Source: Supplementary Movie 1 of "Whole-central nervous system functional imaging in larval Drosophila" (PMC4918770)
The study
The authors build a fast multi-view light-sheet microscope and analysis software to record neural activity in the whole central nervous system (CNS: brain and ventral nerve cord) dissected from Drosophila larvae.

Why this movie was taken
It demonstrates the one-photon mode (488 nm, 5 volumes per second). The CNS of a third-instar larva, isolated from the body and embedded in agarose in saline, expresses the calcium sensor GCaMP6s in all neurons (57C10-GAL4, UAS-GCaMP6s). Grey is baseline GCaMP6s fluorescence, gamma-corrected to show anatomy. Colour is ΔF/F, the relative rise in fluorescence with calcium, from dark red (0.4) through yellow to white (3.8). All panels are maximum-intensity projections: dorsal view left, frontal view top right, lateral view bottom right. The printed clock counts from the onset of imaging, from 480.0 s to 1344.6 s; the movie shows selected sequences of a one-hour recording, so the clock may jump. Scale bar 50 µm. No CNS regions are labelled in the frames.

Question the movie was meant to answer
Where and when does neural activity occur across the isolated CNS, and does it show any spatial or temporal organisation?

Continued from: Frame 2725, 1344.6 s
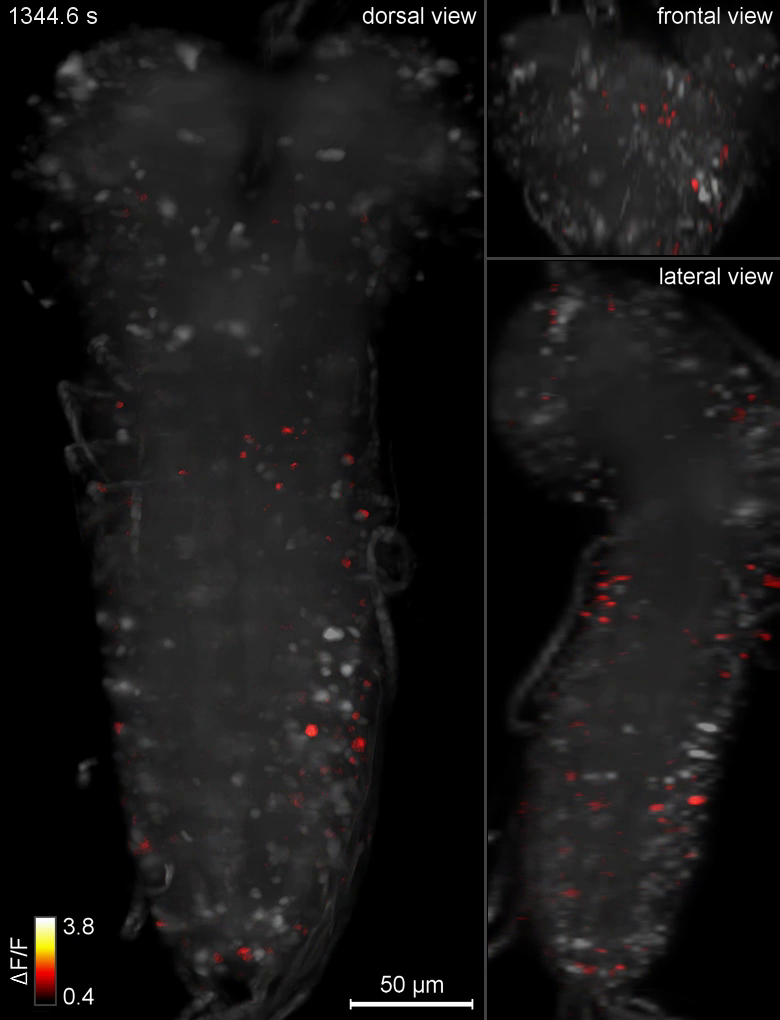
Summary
The isolated larval CNS generates organised activity without muscles or sensory feedback. The ventral nerve cord alternates rest with bouts of waves in the dorsal neuropil, where motor neuron dendrites are known to lie, and segmental nerve fibres usually brighten too, consistent with motor output.

Backward-type waves came in three trains: four at 492–540 s, about 13–19 s apart; five at 805–837 s, 7–8 s apart; and four at 1145–1184 s, with a weak one at 1199 s. Each crossed about five segments (110 µm) in 1–2 s. Forward-type waves started at the back near 592 and 897 s, then in trains from about 1228 to 1277 s (weak, 10–12 s apart) and from 1303 to 1334 s (four waves, 7–10 s apart). They were usually slower, taking about 2–6 s over the same distance, though one took about 1 s. Some volleys were nearly synchronous (569, 602, 797.8 s), and a posterior burst at 561 s failed to become a wave.

Recurrent excitation and intersegmental coupling probably sustain and spread these bouts. Many somata gained calcium during bouts and outlasted the neuropil, as at 1189.6 s. By 1344.6 s only fading somata remained.

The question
The movie answers well where activity occurs and that it is organised. Activity concentrates in paired, segmentally repeated neuropil columns of the cord (602.0 s), while the brain lobes stay mostly below threshold; in behaving larvae too, thoracic and abdominal networks suffice for exploratory crawling and turning, with the brain modifying them (PMC4446794). In time, bouts alternate with near silence (480.0, 890, 1289.6 s), and within bouts waves repeat every 7–19 s. In space, waves run either way: posterior at 897.8 s, then mid-cord by 900.8 s; anterior by 1134.6 s, then rearward by 1146.6 s. These orders match forward and backward crawling programmes, slowed as expected for isolated cords (PMC4637366). Clock jumps, 1-s steps between volumes and GCaMP6s decay leave the fastest volleys and neuron-level order unresolved.

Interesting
First, during backward bouts the anterior columns surge on alternate sides every few seconds, and in the 805–837 s train the same side flares just before each wave; during the strong forward bouts (595–617 and 1303–1337 s) the two sides move together. Such asymmetry resembles fictive turning (PMC4637366). I am confident of the pattern, unsure whether it triggers the waves. Silencing one side of the thoracic cord, or midline section there, could test it.

Second, posterior starts coincide with weak anterior activity across a quiet mid-cord (595, 897.8 s), with paired medial spots bridging the gap and lighting ahead of the forward front. Long-range interneurons may couple the ends; confidence is moderate. Sparse labelling and connectomics could identify the spots, and mid-cord transection or local silencing could test coupling.

Third, somata keep slower time than the waves. Dorsal midline cells rise after bout onset and outlast it, longer after long bouts. Tip cells build up some 15–25 s into backward trains but flare within seconds during the later forward trains (1239–1251 and 1306–1321 s), and posterior bursts continue while they are bright, so they do not simply suppress them. Both groups may be modulatory cells integrating recent activity, or may just clear calcium slowly; confidence in a role is low. Identify them with transmitter or peptide markers, record voltage, and silence or activate them optogenetically.

